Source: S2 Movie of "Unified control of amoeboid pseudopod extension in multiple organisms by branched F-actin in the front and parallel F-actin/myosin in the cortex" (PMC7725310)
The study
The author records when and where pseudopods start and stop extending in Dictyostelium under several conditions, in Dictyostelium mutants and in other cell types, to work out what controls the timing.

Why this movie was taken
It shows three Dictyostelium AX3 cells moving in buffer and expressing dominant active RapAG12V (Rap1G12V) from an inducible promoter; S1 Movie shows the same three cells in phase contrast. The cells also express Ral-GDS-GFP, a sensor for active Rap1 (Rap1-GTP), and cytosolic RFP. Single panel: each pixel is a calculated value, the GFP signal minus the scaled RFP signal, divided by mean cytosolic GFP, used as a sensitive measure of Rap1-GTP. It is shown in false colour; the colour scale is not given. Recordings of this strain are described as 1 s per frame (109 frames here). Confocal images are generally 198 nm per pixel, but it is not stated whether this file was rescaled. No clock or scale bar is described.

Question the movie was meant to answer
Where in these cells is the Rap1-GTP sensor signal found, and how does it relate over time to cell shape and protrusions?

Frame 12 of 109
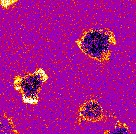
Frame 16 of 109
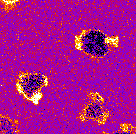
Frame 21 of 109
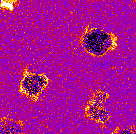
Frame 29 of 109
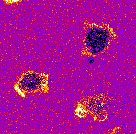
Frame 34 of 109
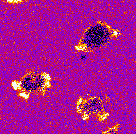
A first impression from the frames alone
Two opposed Rap1-GTP fronts turn around the rounded cell in the same sense. Seen in the sampled frames: at 13-16 sensor sits in two opposed fronts, on the outer flank and on the opposite flank. The outer-flank signal then appears in order at the edge nearer the third cell (22), on the side facing the third cell (25), and at the corner toward the second cell (29-34). Over the same frames the partner moves from the opposite flank to the side away from the neighbours (22-28), then to the outer flank (31-34). Both ends therefore turn by roughly a third to nearly half a turn in about 20 s. The notes describe these as separate fronts being replaced. One signal continues afterwards along the side facing the second cell (41-50) and beyond it (53-56), although the pattern weakens at 38-39 and a bud at the far edge does not fit. Inference: a rotating two-armed wave, or each fading front priming its neighbour on one side, would give ordered rather than random front choice. Established: travelling Ras/PIP3/actin waves and ordered rotating shapes are known in Dictyostelium. Here it would occur with locked-on Rap1.

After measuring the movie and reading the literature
One cell's two fronts briefly step clockwise
In one of three amoebae carrying a permanently active Rap1 protein, two opposite protruding patches shifted clockwise by about 150 degrees in one short episode, but they did so by creeping and being replaced, and across the movie new patches appeared on either side equally often.

The missing control comes first: no uninduced or wild-type movie exists here, and the only other movie is the phase contrast of the same three cells. The finding is one episode in one of three cells.

These amoebae carry Rap1G12V, and the movie maps a Rap1-GTP sensor. The reader saw two opposed fronts on the upper cell turning together. The displacement is real. One front goes from about 67° to 107° and is followed by one at 192-237°; the other goes from 272° to 337° and is followed by one at 42-82°. The axis through both turns 154° over frames 13-34, the largest forward turn in the three cells. Phase contrast shows the same protrusions, and the outline alone turns 102°. The look-up table inverts cleanly and no splice is seen. Interior texture shows no turning at lag 1, where an imposed 7° per frame is recovered, though lag 2 is unreliable.

It is not shown to be a wave. The axis creeps at about 3° per frame and lurches twice, up to 27° per frame, then stops. Each lurch is a handover: a new front appears 70-85° ahead while the old one remains. In the same cell the axis turned -124° just before. With the cell's own patches at random angles, the chosen window gives p = 0.057, and such a turn anywhere in the record p = 0.15-0.43.

The idea that a fading front primes its neighbour on one side was tested directly. Over all three cells, new patches start clockwise or anticlockwise of the nearest front equally often (13:16, 14:17, 15:11, 7:9). They also commonly start far from existing fronts, so I withdraw local memory as the cause, noting that very close patches merge in my segmentation.

Timing must be corrected: S1 File gives 4 s per frame, so the episode lasts about 84 s, several pseudopod lifetimes of 10.4 s growth, not 20 s.

The best reading is sideways creep of fronts plus replacements on a random side that happened to agree once. A short rotating mode remains possible: 4 of 4 patches crept clockwise, and Maeda et al. describe rotation as lateral propagation of pseudopodia in wild-type Dictyostelium, period 2.5-3.5 min. A clockwise bias is published, but here it depends on threshold.

The source paper measures rates, numbers and distances of pseudopods, with 4 cells and 2 movies for Rap1G12V, not their angular order. What is left as new is a single episode of a known kind; its cause is untested.

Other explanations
1. Transient rotating two-armed wave, or Maeda's rotation pattern. For: clockwise creep in 4 of 4 patches; net clockwise asymmetry for the top cell, lag 5 0.16, bootstrap 0.06-0.31; 154° in 84 s extrapolates to about 3.3 min per turn, near Maeda's 2.5-3.5 min. Against: jumps, stop, prior reversal, shuffle. 20%.
2. Each fading front primes its neighbour on one side. Against: onset side even in 4 of 4 thresholds; even the side of these two handovers changes with threshold under a nearest-front rule (frame 30: +95 or -117/-112). 3%.
3. General clockwise bias. For: mean asymmetry positive in 3 of 3 cells; published clockwise migration. Against: several left and low intervals include zero; patch drift signs 19:3, 17:7, 16:12, 13:6 (p 0.0009, 0.06, 0.57, 0.17) depend on threshold; onset sides even; published bias only 0.8°/min; image handedness unknown. 4%.
4. Whole-cell rotation, stage, centre or noise error: see controls. 3%.

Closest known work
Nearest: PMC2581918 (Maeda 2008, passages read): wild-type Dictyostelium shape shows elongation, rotation (lateral propagation of pseudopodia) and oscillation, period 2.5-3.5 min, in vegetative and starved cells; credits Killich et al. Same: kind and possible timescale. Differs: no Rap1G12V and no Rap1 sensor. Left as new: one brief episode in one Rap1G12V cell.
PMC6432713 (read): Ras-GTP and PIP3 waves along the periphery under latrunculin and caffeine.
PMC8479871 (read): PIP3 waves parallel to the contact perimeter, with reversals of sense.
PMC3305346 (read): protrusive activity travels along the boundary; non-adherent myosin II-null cells lack curvature waves.
PMC3310873 (read): local memory model. PMC2668753 (read): ordered splitting and de novo pseudopods.
PMC7465517 (read): Rap1G12V gives uniform Ras-GTP and pseudopods in all directions; here the Rap1 sensor forms discrete fronts.
PMC5736583, PMC13710842 (read): slight clockwise migration.

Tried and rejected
One-sided priming: onset sides even. Adjacent placement by local memory as the cause: not supported. First-harmonic phase: two opposed fronts cancel. Dark-core tracking lost the low cell; replaced by phase masks, then clipped where neighbours merged. Long-lag cross-correlation was dominated by jumps. General chirality: threshold-dependent, not claimed. Interior rotation at lag 2: unreliable.

